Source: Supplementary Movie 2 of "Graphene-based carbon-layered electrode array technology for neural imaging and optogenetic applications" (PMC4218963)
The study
The authors build a thin, flexible electrode array with four-layer graphene sites and traces on Parylene C plastic, with gold only in the outer traces and connection pads. They implant it on the brain surface of rats and mice under a glass cranial window, and test it for electrical recording, light stimulation and imaging.

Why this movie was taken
It is one of two blood flow recordings made through graphene electrode sites in different rats (male Sprague-Dawley). The anaesthetised animal's head was held still under a fluorescence stereoscope, and a camcorder filmed through its light path. The green single-panel view fits the paper's fluorescence imaging: FITC-dextran injected into the blood, so vessels of the cortex glow green under blue (470 nm) light. The caption does not state the dye or illumination for this clip. There is no untreated or metal-electrode panel. No clock or scale bar is shown; frame interval and scale are not given. Many frames are duplicates.

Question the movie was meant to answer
What can be seen of the brain surface vessels and the blood moving in them when filmed through the graphene array?

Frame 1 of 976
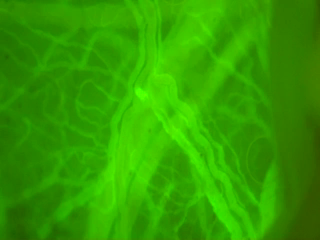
The system is the blood supply at the surface of a living, anaesthetised rat's cortex, lying beneath a graphene array and a glass window. Pial arteries branch across the brain and send vessels down into the cortex, capillaries exchange oxygen and glucose with neurons and glia, and veins collect the blood back at the surface. The overlying dura has its own vessels. If the signal is FITC-dextran, as seems likely, it marks plasma: the large dextran stays mostly inside intact vessels, while red cells exclude it and can appear as darker grains or streaks. The recording asks whether these vessels and their moving blood can be followed through the device.

At this moment the vessels are filled with tracer, from wide trunks to fine, looping branches. Sharply focused, winding vessels run side by side over broad, blurred trunks, so at least two depths are present, probably dural vessels or new growth under the implant above pial veins. The thin ring beside the diagonal bundle is probably the outline of an electrode site, with tissue still visible inside it. A compact bright spot near the central junction could be a vessel bend seen end-on or pooled tracer. Filled vessels show that tracer has reached them; a single frame cannot show current flow or its direction.

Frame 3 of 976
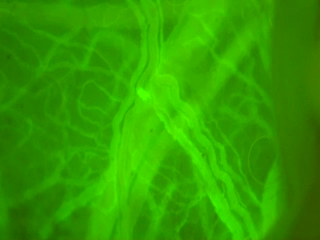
The vessel bed keeps its form over this short interval, and blood in the brightest vessel of the diagonal bundle is probably moving. Faint lighter and darker patches along that vessel match best between the two moments when shifted away from the junction by about one vessel width. Red cells exclude plasma tracer, so such patches are probably local differences in red-cell content. A single pair gives only a hint of direction.

The trunks, winding vessels and fine loops stay filled, with no clear change in calibre or branching and no sign of tracer leaking into the tissue. The tissue and the thin ring taken as an electrode outline shift sideways together by a small amount, which movement of the head or the camera explains better than vessels sliding beneath the array. A few dark specks over the central trunk and the diagonal bundle keep their places relative to the vessels. Unlike the patches, they are therefore fixed marks on the tissue, array or window rather than cells carried by the stream.

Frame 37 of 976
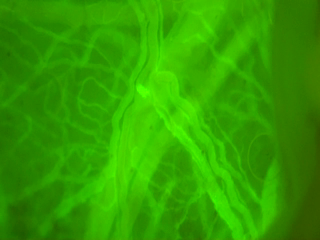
Blood runs through the brightest vessel of the diagonal bundle, away from the junction. Lighter and darker patches inside it, probably uneven red-cell content in the plasma tracer, advance by about one vessel width from each new image to the next and repeat this direction through the interval. This shows perfusion, but without a frame interval or scale it gives no true speed, and direction alone does not say whether the vessel is an artery or a vein.

The trunks and fine loops keep their calibre and branching, and no haze of tracer spreads from any vessel. Vessels, ring and specks drift together along the central bundle, which points to head or camera motion. At the top of the central bundle, a middle vessel runs between two close companions, separated by dark lines that are probably walls or gaps. In the dura, arteries often travel between paired veins in this way, which supports a dural reading of this sharp layer. Faint lengthwise streaks within the trunk below the junction could be side-by-side laminar streams or just overlapping vessels. No flow direction can be read in that trunk.

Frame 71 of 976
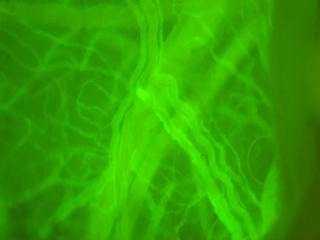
The surface circulation stays perfused, and blood continues along the brightest diagonal vessel away from the junction, its faint patches still advancing by about one vessel width per new image. Trunks, paired vessels and fine loops keep their calibre, so there is no change in tone. Late in the interval the whole field brightens abruptly by about 3% and begins to fade back. The light-blocked area beyond the straight border brightens too, so this is a change in lamp, camera exposure or stray light, not fresh tracer arriving.

Vessels, ring and specks pause, then move back together along the central bundle, opposite to the drift before. This fits head or camera settling. The brightest diagonal vessel has an uneven, scalloped margin, while its companions look smoother, and the bumps keep their places while the patches inside move past. The bumps therefore belong to the wall or to small overlapping vessels rather than to passing blood. Irregular walls can reflect remodelling beneath an implant, but this movie has no earlier view to test that.

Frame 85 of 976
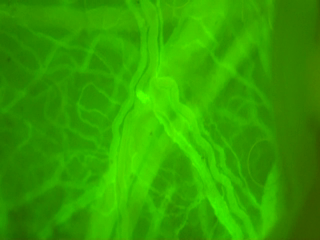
The vessels of the cortex and its coverings stay filled and keep their calibre, with no leak, closure or local dilation, and the patches in the brightest diagonal vessel still move outward from the junction. Vessels, ring and specks continue the same shared drift by a small step. A second thin arc, partly visible near the upper end of the central bundle, moves with them. This fits a second electrode site, and the shared drift shows no large slippage of brain beneath the device.

Two stable features help map the circulation. Where a slender vessel crosses the broad, blurred trunk beside the junction, the crossing is brighter than either vessel. Tracer stacked at two depths would add its light this way, so this is probably an overpass rather than a branch. At the head of the diagonal bundle, a rounded contour with faint concentric lines suggests that a vessel bends sharply there, perhaps to join the central bundle or dive. How the outward stream connects to either is not resolved.

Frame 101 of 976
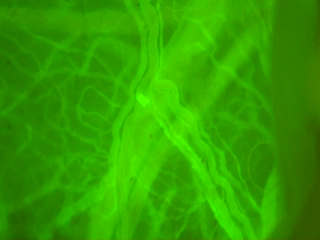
The surface circulation stays filled and its tone does not visibly change. The dark gaps between vessels of the diagonal bundle keep their width, so neither constriction nor a clear pulse in vessel diameter is detectable, while the patches in the brightest vessel keep moving away from the junction. Vessels, ring and specks continue their shared drift along the central bundle, with a slight sideways wobble. Head or camera settling still fits the drift, while breathing may contribute to the wobble.

Beneath the diagonal bundle, a fine, winding vessel reaches the margin of the brightest vessel, and a short, thin vessel lies in the gap between that vessel and its neighbour. If they connect, the first could be a side branch leaving an outflowing artery or a tributary joining a vein, since outward flow in the main vessel allows both. The second could be a small bridge that gives blood an alternative route. Overlap at different depths could look the same, and no moving pattern is detected in the fine winding vessel to settle this.

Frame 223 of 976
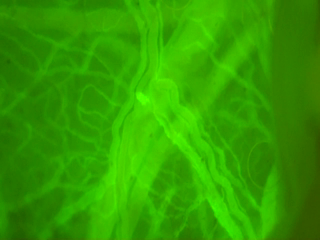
Two kinds of movement show that the circulation is alive beneath a steady form. Patches of uneven red-cell content keep travelling outward in the brightest diagonal vessel, and a fainter pattern moves along a fine vessel out beyond the loop, toward the central bundle. A fast rhythm also appears. The blurred band bordering the dark wedge slides sideways and back about once every five frames, by only a few hundredths of its breadth, while the sharp vessels and the ring barely follow. This is probably the heartbeat moving deeper vessels and brain beneath a steadier upper layer.

Trunks, paired vessels and fine loops keep their calibre, so vascular smooth muscle is probably holding steady tension, although slow vasomotion could need longer to show. The shared drift peaks, then slowly turns back, as head or camera settling would. A whole-field brightening of about 2% comes and fades, including outside the exposed tissue, so it belongs to the light or camera. No growing haze surrounds the vessels. Rat pial vessels retain large dextran well, whereas dural vessels are fenestrated (PMC4360706), so a slow leak in the sharp layer could still be missed.

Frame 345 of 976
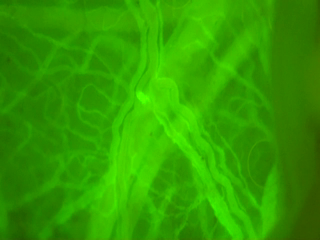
The surface circulation is in a steady, moving state: trunks, paired vessels and fine loops keep their calibre and branching, while blood runs outward along the brightest diagonal vessel. A weaker moving pattern in the slender vessel that crosses the broad trunk heads away from the central bundle, toward the straight border. In a fine vessel out beyond the loop, a slower pattern moves toward the central bundle. Blood therefore moves in different directions in different parts of this bed. The deep band beside the wedge still sways in its fast rhythm, probably the heartbeat.

Tracer signal stays similar across vessels with no advancing front, so the dye has probably already mixed through the circulating plasma, and arteries and veins cannot be separated by which fills first. The lengthwise streaks in the trunk below the junction keep their positions. Laminar streams would need steady inflow to stay so fixed, so overlapping vessels or walls look somewhat more likely. No moving pattern is detected in that trunk; its blur would hide one.

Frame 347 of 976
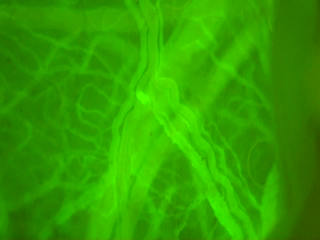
The vessels did not visibly change over this very short step, but the whole field brightened by about 1%. Trunks, tissue between vessels and, more weakly, the light-blocked area beyond the border all rise together. Fresh tracer would brighten vessels first, so a change in lamp, camera exposure or stray light is more likely. Along the brightest diagonal vessel, the patches again match best when shifted outward from the junction, by roughly one vessel width.

Beyond the diagonal bundle, several vessels of different calibre and depth fade out along one shared, nearly straight border. Vessels would not normally end together this way, so they probably continue beneath something that blocks the light, such as the bone or window edge or an opaque part of the implant. The slender vessel crossing the broad trunk can be traced on both sides and stays brightest at the crossing, which still favours an overpass over a branch.

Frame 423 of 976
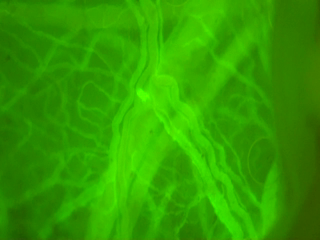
The surface circulation keeps its steady, moving state: vessels of the diagonal bundle hold their calibre and spacing, and none dilates, closes or leaks, while blood still runs outward in the brightest of them. In a fine vessel out beyond the loop, the slower pattern continues toward the central bundle. The deep band beside the wedge keeps its fast sway, now slightly stronger, while the sharp vessels above hardly follow, which again fits a heartbeat acting on a deeper layer. The brief whole-field brightening fades back without any haze remaining. Vessels, ring and speck drift back together along the central bundle, most simply head or camera movement.

Beside the shared border, a bright, spindle-shaped patch tapers to a point. It neither grows nor blurs outward, as tracer escaping into tissue might, so it is more probably a broad vessel partly hidden by the bone or implant edge than an active leak; a stable older pool remains possible.

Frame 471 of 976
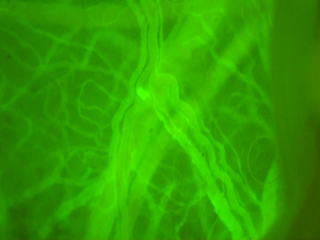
The surface circulation stays in its steady state: vessels of the diagonal bundle keep their calibre and spacing, blood keeps running outward in the brightest one, and tracer neither fades nor spreads. The deep band beside the wedge slides back and forth with the probable heartbeat by a few hundredths of its breadth. Both its margins move the same way, so it is being pushed sideways rather than swelling. There is no sign of slower vasomotion. Vessels, ring and speck shift together only slightly.

The compact bright spot at the central junction keeps its size, shape and place against the vessel edge. Passing blood would carry a clump away and an active leak would spread, so a vessel bend seen end-on or an old, static pool remains more likely; its core is too bright for the camera to show small changes. Beyond the central bundle, on the side away from the diagonal bundle, fine vessels outline a nearly closed loop that keeps its course. If its crossings are true junctions, blood could bypass a blocked segment there, as in other meningeal networks, but overlap is not excluded and no moving pattern is detected within the loop.

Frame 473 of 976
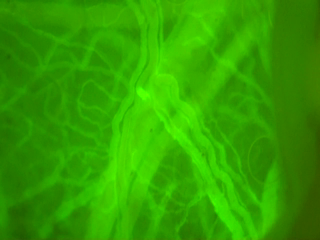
The vessels did not visibly change over this very short step, but the whole field brightened by about 1.4%. The rise includes the light-blocked area beyond the border, so it is a change in light or camera exposure rather than more tracer or blood. Calibre and spacing in the diagonal bundle are unchanged.

This single step shows flow only weakly. The patches in the brightest diagonal vessel match somewhat better when shifted outward from the junction than inward, which agrees with the earlier direction but would not prove it alone. In other rodent work, red cells in larger pial vessels travel at millimetres per second. At ordinary camcorder rates they would pass many cell lengths between frames and blur together, which could explain why the broad trunks look still. The frame interval is unknown, so slow flow in those trunks is not excluded either.

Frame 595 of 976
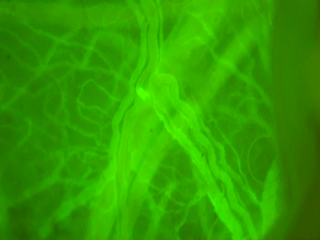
Blood flow becomes easiest to follow in this interval. Bright patches in the brightest diagonal vessel travel away from the junction over several successive images, about one vessel width or a little more each time. Red cells exclude the plasma tracer, so these are probably plasma-rich stretches between denser groups of cells. Much slower grains creep the same way in a thin vessel at the head of the bundle. Weaker patterns run toward the border in the slender vessel and toward the central bundle in the far fine vessel. Different vessels thus carry blood at different rates and in different directions.

The deep band keeps its fast sway, probably with the heartbeat, while calibre, spacing and tracer signal hold and the last brightening fades. In the darker wedge between the central trunk and the diagonal bundle, several fine vessels converge on a brighter, star-shaped spot that keeps its place and arms. It could be a small collecting venule or a vessel turning down into the cortex and seen partly end-on. Crossings at different depths could look the same, and whether it gathers or distributes blood stays unresolved.

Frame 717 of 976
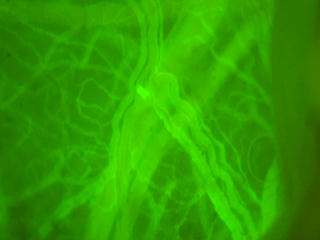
The surface circulation stays in its steady, moving state: the diagonal bundle's vessels keep their calibre and spacing, patches in the brightest one run outward from the junction, and no vessel closes or leaks. Weaker moving patterns persist in the slender vessel, toward the border, and in the far fine vessel, toward the central bundle. The deep band continues its fast sway. Vessels, ring and specks shift together by a small amount, so that slow motion still belongs to the head or camera. The star-shaped spot in the dark wedge keeps its arms; its role as a collecting venule remains a guess.

The tissue between the resolved vessels keeps an even, dim glow. Part of it probably comes from plasma in the capillary bed below, too fine and too scattered to resolve, with stray light from the large vessels adding to it. Steady leakage into the tissue should brighten this glow over time, yet it dips by under 1% along with the whole field, although very slow escape would be missed.

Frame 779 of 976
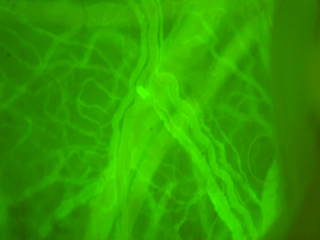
The surface circulation stays in its steady state: the diagonal bundle's vessels keep their calibre and spacing, blood runs outward in the brightest one and toward the border in the slender vessel, and tracer neither fades nor spreads. Vessels, ring and specks make only small shared shifts beneath the fast sway of the deep band.

The broad, blurred vessels help explain the layering. One runs toward the diagonal bundle from the far side of the junction, and a similar band emerges on the near side roughly in line with it, bordering the dark wedge. They could be one large pial vessel passing beneath the bundle. Their blur, and the way the near-side band sways with the probable heartbeat while the sharp vessels do not, both place them below the bundle. This supports putting the sharp layer in the dura or in new tissue above the brain. The far-side stretch sways much less, however, so two separate trunks could line up by chance, and strong sway alone cannot make the band an artery because brain or a neighbouring artery could push a vein.

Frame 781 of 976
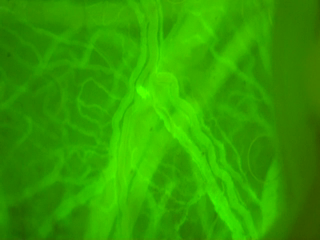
The vessels did not visibly change over this very short step, but the whole field brightened by about 1.7%. The light-blocked area beyond the border rises as well, so light or camera exposure changed, not vessel filling. Patches in the brightest diagonal vessel match slightly better when shifted outward, which agrees with the earlier flow but is weak for one step.

Beside the central bundle, on the side away from the diagonal bundle, a broad, blurred vessel meets the lower central trunk at a slant and widens toward it, while a narrower blurred vessel further out seems to send a connecting branch to it. This pattern fits pial venous tributaries, which in other cortical imaging collect blood from smaller vessels and grow wider toward the main vein. If so, blood would run toward the trunk, but an artery dividing outward could taper the same way. No moving pattern is detected in the trunk to settle this.

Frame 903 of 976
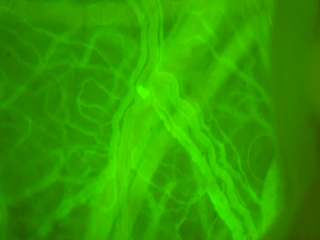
The surface circulation stays in its steady, moving state: the diagonal bundle's vessels keep their calibre and spacing, patches in the brightest one still run outward, and slower grains creep the same way in the thin vessel at the bundle's head. The far fine vessel still carries blood toward the central bundle. Two or more brief whole-field brightenings rise and fade, leaving no haze, so they belong to light or camera. The deep band keeps its fast sway.

Beside the brightest vessel of the diagonal bundle, two winding vessels bend largely in step, with a narrow dark gap between them. They probably share one connective tissue bed, as companion arteries and veins do in dura elsewhere, so the tissue would set their path together. Buckling of that layer under the implant could also bend them alike. The bends hardly move with the heartbeat-like rhythm that shakes the deep band, so pulse-driven flexing is slight here. No moving pattern is detected along these two vessels, so whether they run with or against the brightest one stays unknown.

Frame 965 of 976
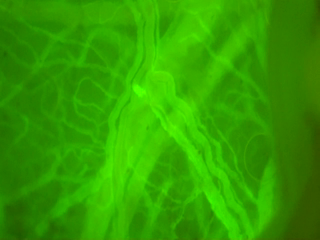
The circulation runs steadily almost to the end of this interval: patches keep moving outward in the brightest diagonal vessel, slow grains creep in the thin vessel at the bundle's head, and the deep band sways in its fast rhythm. A whole-field brightening of nearly 3% comes and fades, most likely from light or camera.

Then the whole preparation makes a larger, late step. Vessels, ring, specks and the straight border shift together sideways, away from the border, and slightly along the central bundle. Brain pulsing inside the skull moves tissue relative to a fixed edge, as the deep band's sway does on a far smaller scale. This shared step therefore points to the head or camera, perhaps a bump or a deeper breath. The vessels pass through it without visible change in calibre, spacing or tracer signal, so the movement did not squeeze them shut or disturb their filling. Fine vessels inside and around the ring remain visible, which suits a transparent electrode site over a perfused bed.

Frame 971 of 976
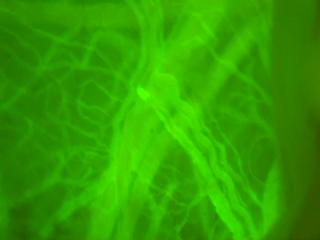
The vessels do not visibly change their tone; instead, the whole preparation jolts abruptly. After a small further move away from the border, vessels, ring, specks and straight border move rapidly together, mainly toward the border and slightly along the central bundle, partly opposite to the previous step. Because vessel spacing and the ring's place over the tissue are kept, this looks like head or camera motion. It is many times larger than the heartbeat-like sway seen earlier, and that sway moved the deep vessels without the sharp ones. A bump, handling or a sudden breath could cause it.

The dark lines in the central bundle blur while the gaps along the diagonal bundle stay clear. The diagonal vessels run roughly along the movement, so motion blur probably erases detail across its path and smooths the scalloped wall; neither change suggests closure or remodelling. The bright spot stays at the junction through the jolt, so it is fixed to the tissue, whether a vessel bend or an old pool. The motion hides the moving patches in the brightest vessel, so flow cannot be judged during the jolt itself.

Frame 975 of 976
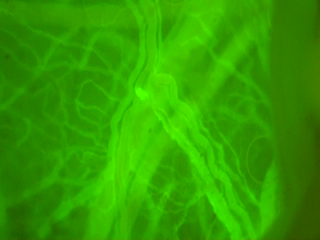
The vessels come through the jolt unchanged: once the rapid movement stops, the dark lines of the central bundle and the scalloped margin of the brightest diagonal vessel return on their former courses. This quick recovery supports motion blur over any closure, spasm or remodelling, and places these features in walls, gaps or overlapping vessels rather than in passing blood. Vessels, ring, specks and straight border then ease back together a little, away from the border, as a head or camera settling after a bump would; one deep breath remains possible. The patches in the brightest vessel again match better shifted outward, though these last steps are few and still include movement.

Calibre, branching and tracer signal end much as they began, with no visible haze around the vessels. The recording therefore shows vessels at two or more depths through the device, including fine loops, with tissue still visible inside the ring taken as an electrode site. It also shows blood moving outward in the brightest diagonal vessel. True speed, and flow in the broad trunks, remain unknown.

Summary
The cortex and its coverings receive blood through arteries, exchange oxygen and nutrients across capillaries, and drain through veins. Dye, probably FITC-dextran in plasma, already fills the vessels at frame 1, and no arrival wave is seen. A sharp layer of winding, paired vessels lies over broad, blurred trunks. The sharp layer is probably dural or implant-associated, and the trunks are probably pial.

Blood visibly moves. In the brightest diagonal vessel, lighter and darker patches, probably uneven red-cell content, run away from the junction by about one vessel width per new image through most of the clip. Weaker patterns move in three finer vessels. The deep band beside the wedge also slides bodily about once every five frames, by a few hundredths of its breadth, while the sharp layer and ring barely follow. A much weaker sideways wobble repeats about every 35 frames. Their ratio, near 7, matches isoflurane-anaesthetised rats, with about 342 heartbeats and 47 breaths per minute (PMC13152982), so these are probably heartbeat and breathing, although the anaesthetic here is not stated and no pulse was recorded.

Calibre, branching and tracer signal hold, and no haze spreads. Brief whole-field brightenings of 1–3% (near frames 67, 143, 349, 473, 783, 817 and 941) also reach the light-blocked margin, so they come from light or camera. A slow shared drift peaks near frame 129 and is mostly undone by 423–471; a step and jolt follow at about 951–975. Head or camera movement explains these.

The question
The movie answers this largely. Through the array, it shows vessels at two or more apparent depths: broad trunks, paired winding vessels and fine loops (frames 1, 471, 779 and 975). Faint vessels and tissue remain visible inside and around the ring, which fits a transparent electrode site if the ring is its outline. How much of the view the graphene covers is not marked.

Moving blood can also be seen, but unevenly. Direction is clear in the brightest diagonal vessel (easiest near frames 563–607). It is weaker in the slender vessel running toward the border, in a thin vessel at the bundle's head and in a fine vessel beyond the loop. No flow is detected in the broad trunks or the winding companions, which does not mean they are still. Without frame interval or scale there are no speeds, and direction alone does not separate arteries from veins. Without a metal or bare-tissue panel, the benefit of graphene cannot be judged.

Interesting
1. The deep band moves with a heartbeat-like rhythm while the sharp vessels above barely do. Both its margins shift the same way, so it is pushed rather than swelling. Confidence is high for the rhythm and for separate mobility, moderate for a cardiac cause. A simultaneous heart trace and depth-resolved imaging would test it.

2. The brightest diagonal vessel keeps a scalloped margin (frames 101, 471, 975) while blood passes outward within it. It could be a remodelled dural vessel or new growth under the implant. Confidence is high for flow direction, low for remodelling. Repeated imaging from implantation, sham windows and wall staining would test this.

3. A compact bright spot stays fixed at the central junction, even through the jolt. It could be a vessel bend seen end-on, a small aneurysm or an old dye pool. Confidence is high that it is fixed, low about its identity. A depth stack and a second dye injection would show whether it fills with the circulation.

4. Fine vessels form a nearly closed loop beside the central bundle, which could let blood bypass a blockage. Confidence is low to moderate, because crossings can mimic junctions. Red-cell tracking and targeted occlusion of one segment would reveal any rerouting.

